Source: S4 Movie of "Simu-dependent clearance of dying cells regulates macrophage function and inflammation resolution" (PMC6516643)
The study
The authors use living Drosophila embryos to ask how dying cells, and the receptor Simu, affect the behaviour of macrophages (plasmatocytes). Simu is a cell-surface receptor that macrophages and glia use to recognise and engulf apoptotic cells.

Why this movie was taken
It records the undirected (random, or wandering) migration of macrophages at stage 15 on the ventral midline, with no wound made. Upper panel: control embryo (w;;crq-GAL4,UAS-GFP). Lower panel: simu mutant embryo (w;simu2;crq-GAL4,UAS-GFP). Macrophages express cytoplasmic GFP (green); GFP is excluded from phagosomes, so these appear as dark vacuoles inside the cells. Frames are ventral views, projected from confocal z-stacks of the region between the epithelium and the central nervous system. One stack was taken every 1 min for 30 min; the clock is printed in the frames. The sequence then repeats with the tracks of the cells drawn on it. Anterior is left in the matching figure, and probably here too. Scale bar 20 µm.

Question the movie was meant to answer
How do macrophages move and look in a simu mutant embryo compared with a control when there is no wound?

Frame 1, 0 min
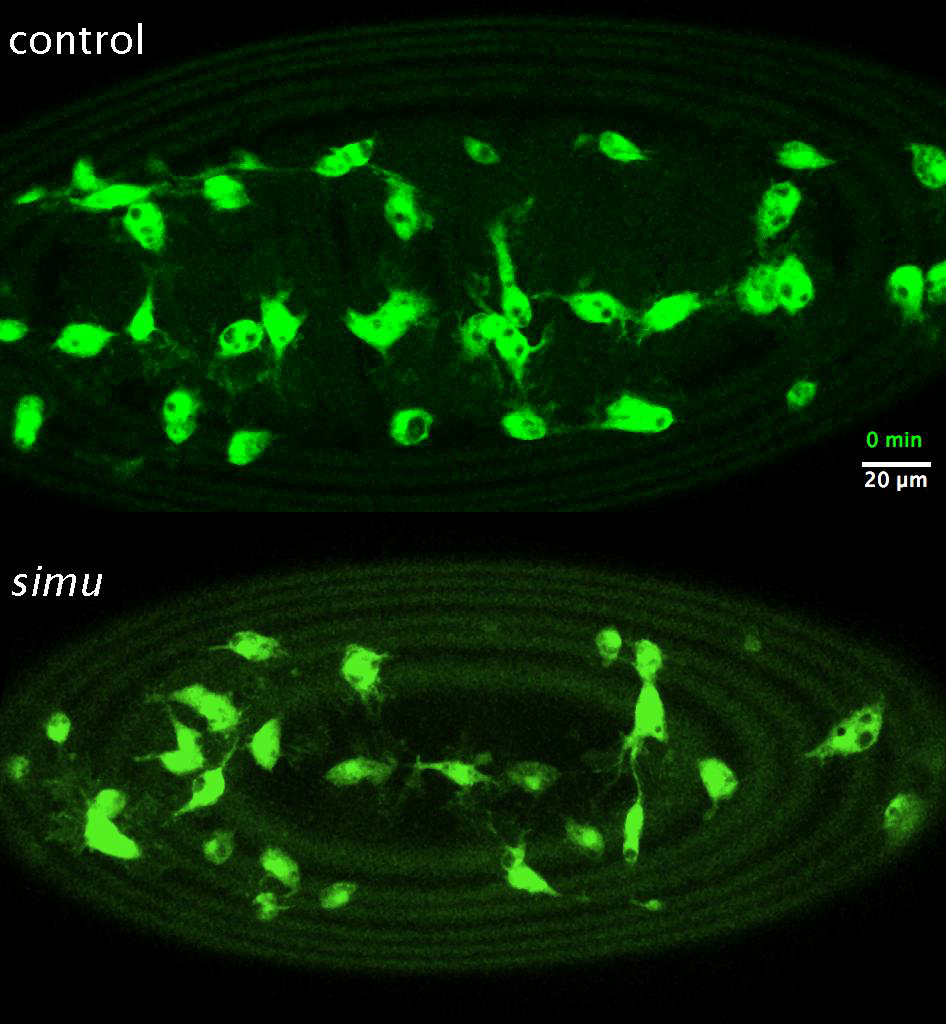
Macrophages patrol the thin space between the ventral epithelium and the nerve cord, both clearing dying cells and roaming. From other work, they arise in the head mesoderm, disperse along the midline by mid-embryogenesis, then spread sideways into roughly three rows, helped by mutual repulsion on contact. Actin-rich lamellae drive their crawling. Simu, on macrophages and glia, binds apoptotic cells and promotes their uptake, so its loss should leave corpses uncleared. The movie asks whether that alters wandering when no wound attracts the cells.

Control macrophages have already dispersed into a midline row and two lateral rows, some linked by fine processes. Many have been eating: rounded GFP-excluding phagosomes sit in their cytoplasm, and one lateral cell is reduced to a rim around a single large vacuole. Faint, ruffled lamellae spread from midline cells, as expected of crawling cells.

The *simu* macrophages have also reached the ventral side and extend protrusions, so dispersal and polarisation do not strictly need Simu. They look sparser and less regularly arranged here, though one embryo and its imaging depth could account for that. Several contain vacuoles, especially posteriorly, so uptake is probably not abolished. Uneaten corpses are unlabelled, and speed cannot be judged yet.

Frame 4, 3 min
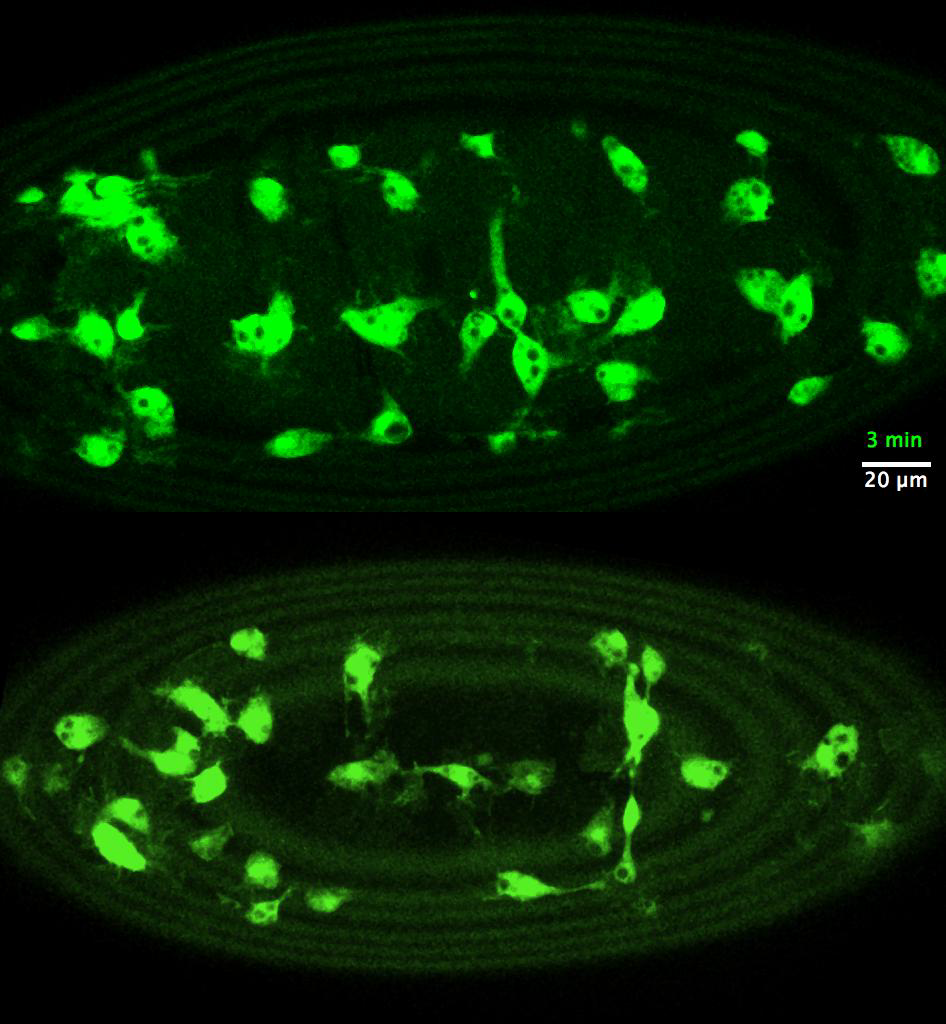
Macrophages are wandering by repeatedly changing shape and direction, with no shared heading, as expected without a wound signal. In the control, two overlapping lateral-row cells come apart: one crawls roughly 10 µm toward the midline while its partner thins or slips out of the imaged depth. The crowded midline trio also spreads out, its members still joined by a narrow bridge. This fits the contact repulsion described in other work, though one pair farther along the midline closes up instead. A posterior cell moves about 15 µm, and several vacuole-filled cells also shift, so a phagosome load does not by itself prevent crawling.

The *simu* cells remodel protrusions just as visibly: one extends a long process toward a vacuole-bearing spindle cell, and a posterior cell rounds up. Yet their bodies mostly travel less, and the three midline cells barely shift. Protrusion therefore persists, while net movement is perhaps weaker. Three minutes in one embryo cannot establish that, and no new engulfment is clearly seen.

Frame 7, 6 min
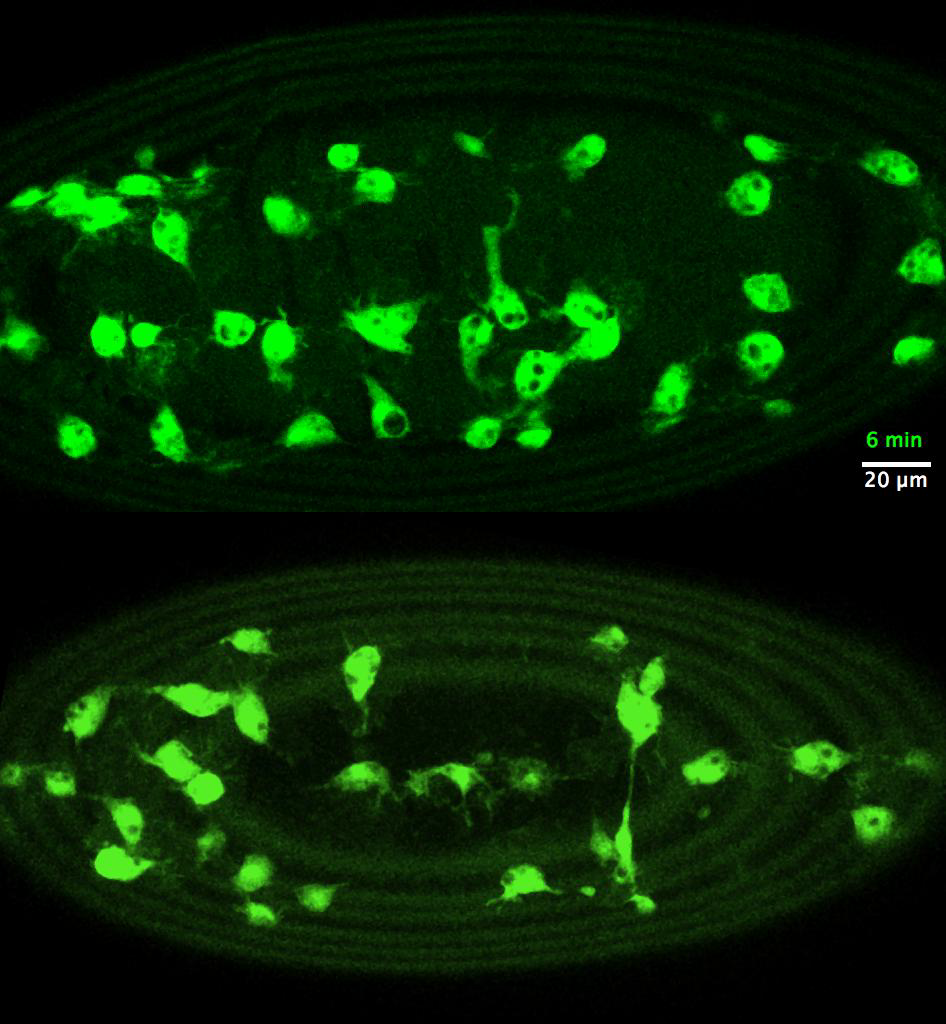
Contact is sending control macrophages in new directions, which supports the repulsion idea. In the posterior midline pair, the overlapping partners deform and then part, and one crawls about 15 µm while keeping its phagosome. The clump farther anterior also resolves into two cells, probably as their lamellae collapse and reform elsewhere. Repulsion is not the only outcome, since the central pair now presses together. As the trio's narrow bridge parts, a tapering process from the posterior partner of that pair meets the trio's lower member and thickens into a broad link, so one contact replaces another within minutes. Another cell travels roughly 15 µm posteriorly, whereas the macrophage around the large vacuole keeps its body nearly still while extending a process.

*simu* macrophages still build and retract protrusions. One withdraws the long process seen earlier, and a spindle cell shifts laterally while a thin strand links it to its neighbour. The midline three again ruffle almost in place, while posterior cells move modestly. The deficit therefore looks more like weak conversion of protrusion into displacement than failure to protrude, though contacts or tethering could contribute. No new uptake is clear.

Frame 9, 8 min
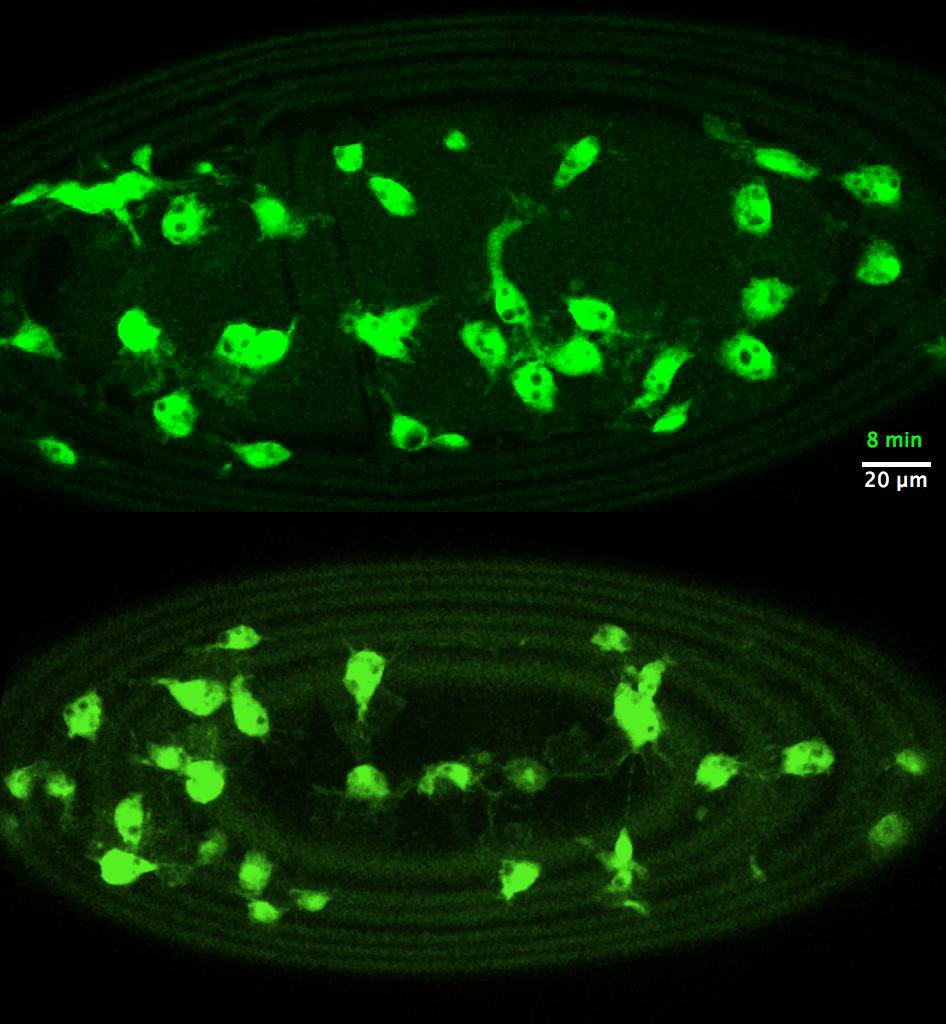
Contacts between control macrophages keep breaking and forming. The central pair that had pressed together parts, as one partner moves about 8 µm along the process that already joined it to the third member of the old trio, so a process made on contact can become the path a cell follows. A lateral-row pair also separates by several micrometres. Meanwhile the anterior midline pair closes up, so contact looks transient rather than uniformly repulsive. One lateral cell crawls about 15 µm anteriorly. The macrophage around the large vacuole now shifts roughly 7 µm with its cargo intact, so its earlier stillness was a pause. Another cell widens its long process and fans out its tip while its body stays put, probably exploring before it commits to a direction.

In *simu*, the strand joining the spindle cell to its neighbour beads and thins almost to nothing, yet neither body shifts appreciably. A faint thread remains, so whether the strand tethers the cells is open. The neighbour puts out several fine processes, and faint lamellae spread beside midline cells. Most bodies still shift little, so the weakness again looks like displacement rather than protrusion. No new uptake is clear.

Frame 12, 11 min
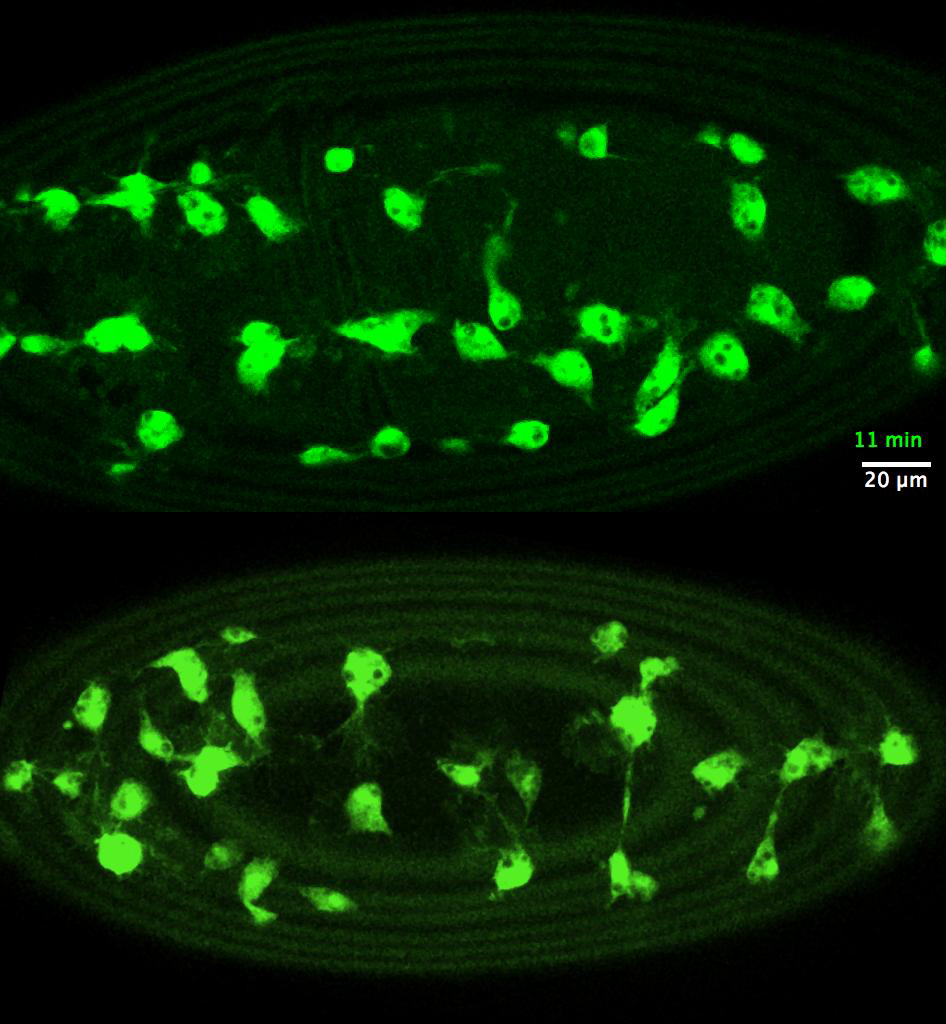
Control macrophages disperse from a crowded midline group, as repulsive contact would predict. A phagosome-laden cell leaves its neighbours and crawls about 14 µm into the lateral row over three minutes, still carrying its cargo. Farther posteriorly, one cell nears another, almost touches it, and the second then points a protrusion away. But contact also attracts or persists: two cells now lie side by side, and a lateral-row cell crawls toward the one around the large vacuole. The long process has thinned while its cell body barely moves, consistent with exploration that was not followed through.

*simu* macrophages reorganise their processes more than their positions. Two midline cells now reach laterally instead of along the midline, and a third shifts about 8–10 µm. The strand that had nearly vanished is thick again while the bodies it joins stay put. Another strand joins a posterior cell to one that enlarges laterally, perhaps by entering the imaged depth. Such links may hold bodies back, though this is unproven. A small anterior macrophage comes to show a vacuole nearly half its own width, but a dimmer one was there a few minutes earlier, so this is not clearly a new meal.

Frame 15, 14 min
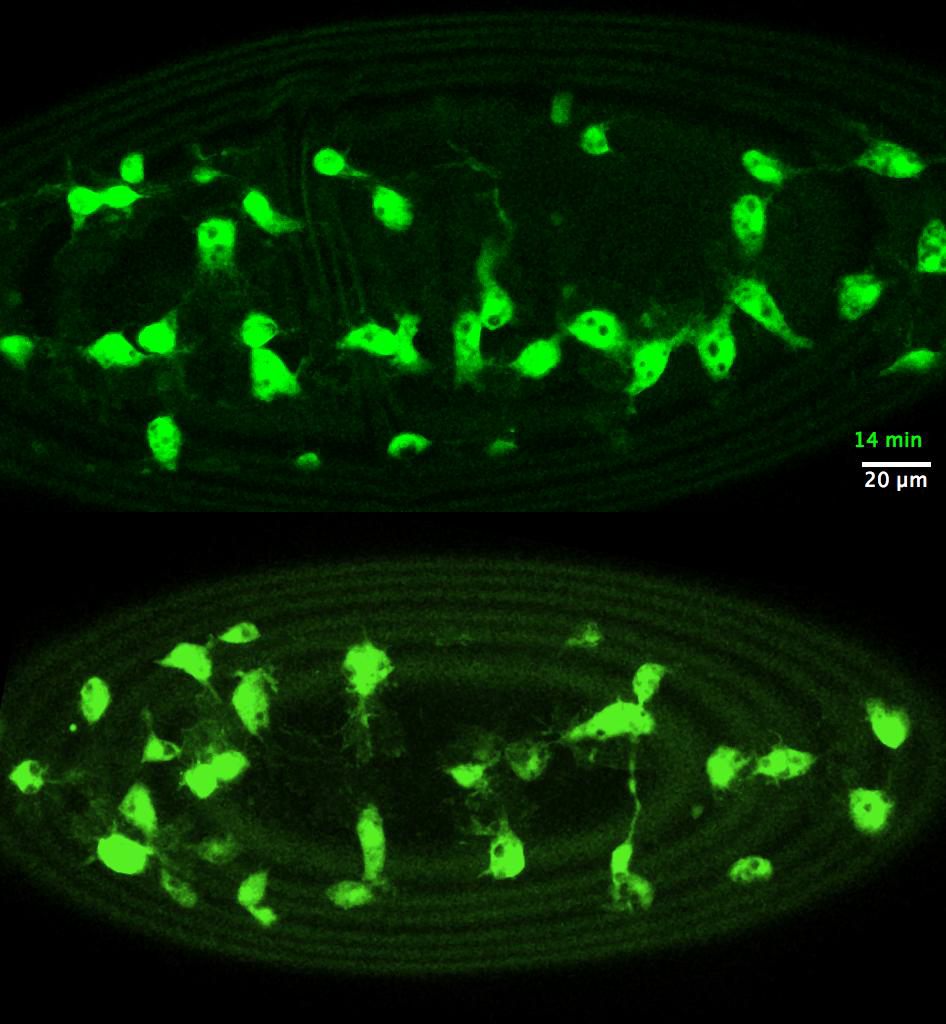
Control macrophages keep exchanging partners, and contact again has mixed outcomes. The posterior pair lying side by side parts within a minute. A strand briefly joins them, then one partner shrinks and fades laterally while the other reaches toward a vacuole-bearing neighbour. Several posterior midline cells now point processes at one another, whereas two anterior lateral-row cells crawl together until they touch. A phagosome-laden lateral cell moves roughly 9 µm toward the midline. The opposite lateral row dims together, so those cells are probably leaving the imaged depth rather than dying or retreating.

In *simu*, a posterior strand parts and is withdrawn, yet the cells it joined shift only a few micrometres without obvious recoil. This weakens the tethering idea raised last time. The still-linked upper cell also stretches its body toward the midline cells despite its strand. A midline cell elongates and moves about 9 µm laterally until it meets another macrophage, so *simu* cells can translocate, though most still remodel more than they travel. No new uptake is clear.

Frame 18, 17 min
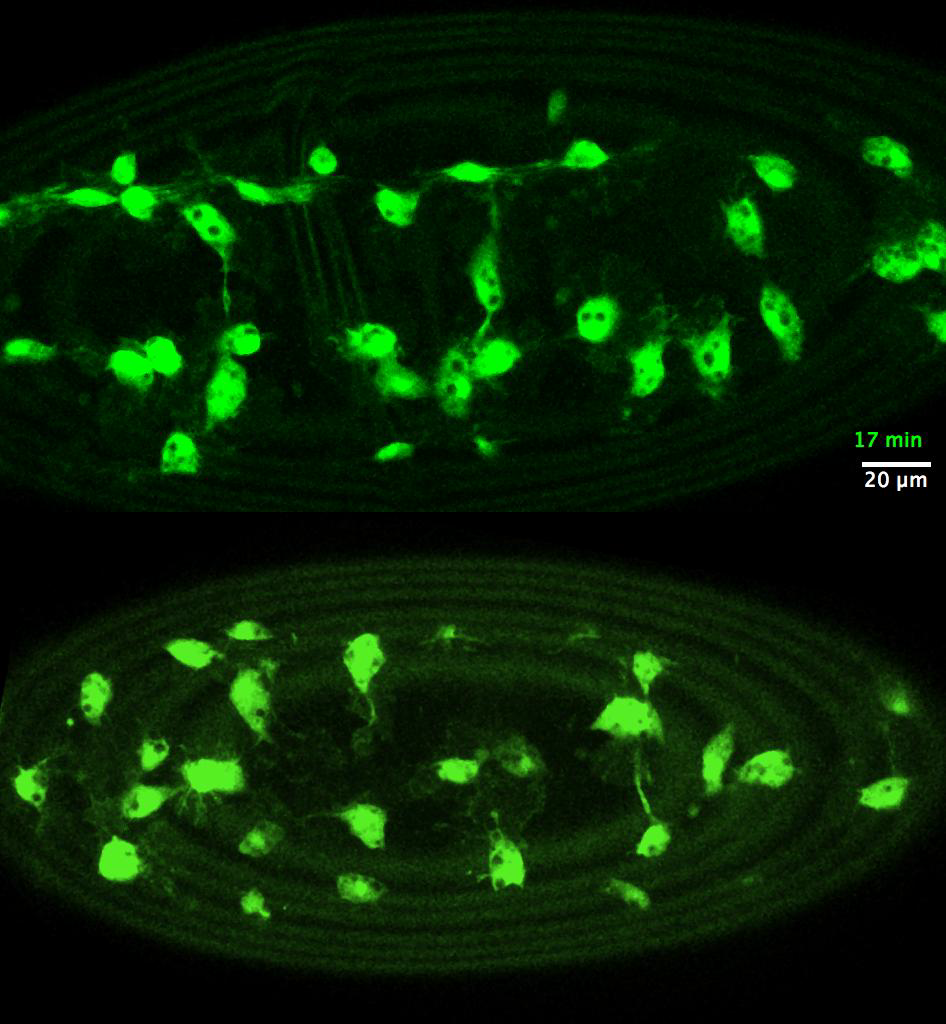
Control macrophages are turning long processes into travel paths. A phagosome-bearing midline cell moves its body about 9 µm along a slender process toward the lateral row, trailing a thin tail to its old neighbours, so an exploratory process can precede translocation. At that row, a wispy process becomes a filled spindle cell within two minutes, either as its body moves in or as it enters the imaged depth. Row members stretch end to end into a chain, which suggests adhesive or shared guidance rather than repulsion. Elsewhere contact still goes both ways: one stacked midline pair parts, while another cell crawls about 13 µm to join the next cluster.

*simu* macrophages mostly reshape in place. Two overlapping anterior cells compact into a spiky clump, and an elongated cell pulls away from its lateral partner and rounds up. One linked cell travels about 10 µm while its strand shortens, so a strand can accompany movement, perhaps even guide or pull it, and need not restrain it. No new uptake is clear.

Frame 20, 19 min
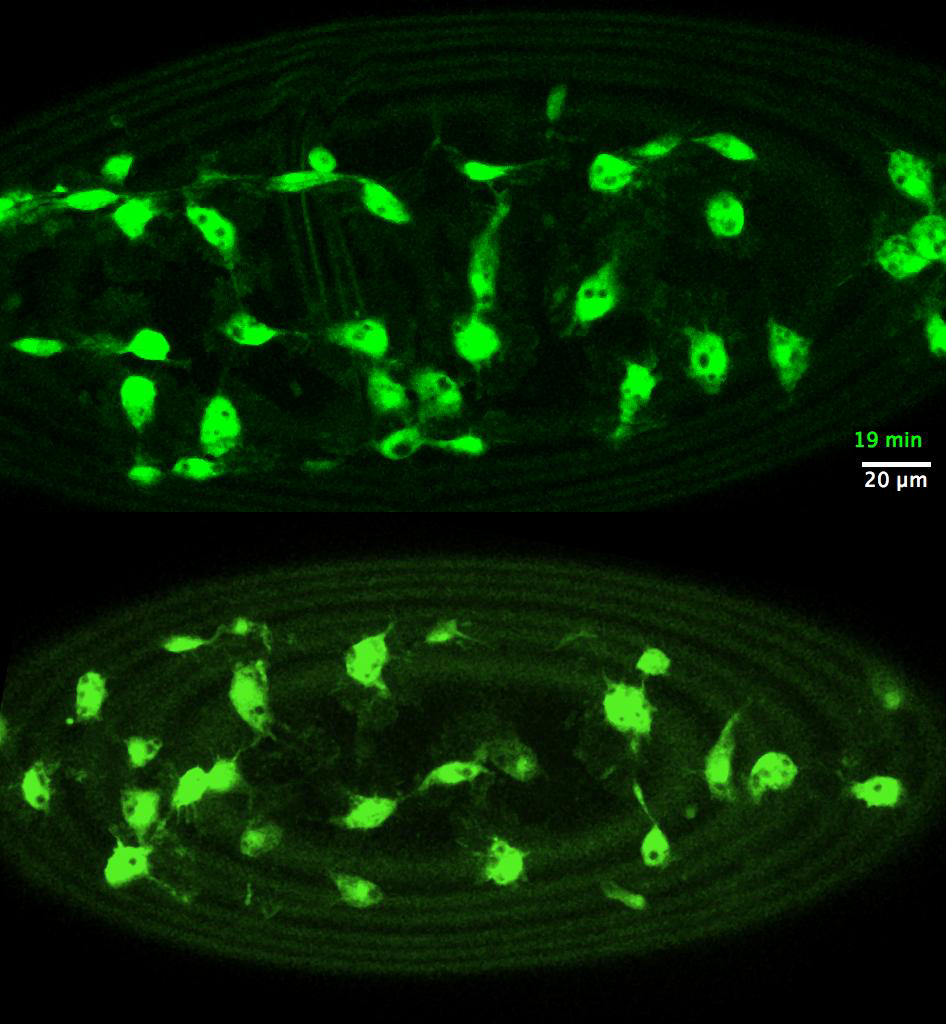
Control macrophages separate by taking different axes, the clearest support so far for contact repulsion. In two anterior midline pairs, one partner crawls about 10 µm toward the lateral row, while the other stays near the midline and extends processes along it. One departing cell first tapers toward its new heading. In the opposite lateral row a posterior cell travels about 14 µm anteriorly to join the chain there, lengthening it even as a neighbouring link breaks, so these connections are transient. The lateral row that dimmed earlier reappears, supporting a change in depth rather than death. One of its cells now shows a large vacuole, more likely returning to view than newly filled.

The *simu* macrophages again mainly reshape. The spiky clump becomes two lobes that stay in contact, and two midline cells stretch into near-contact with little body movement. The posterior strand thins into separate pieces with a gap of several micrometres, either a break or a thread too fine to see. Its cells shift only about 2–3 µm, so there is no sign that losing the link sets them free.

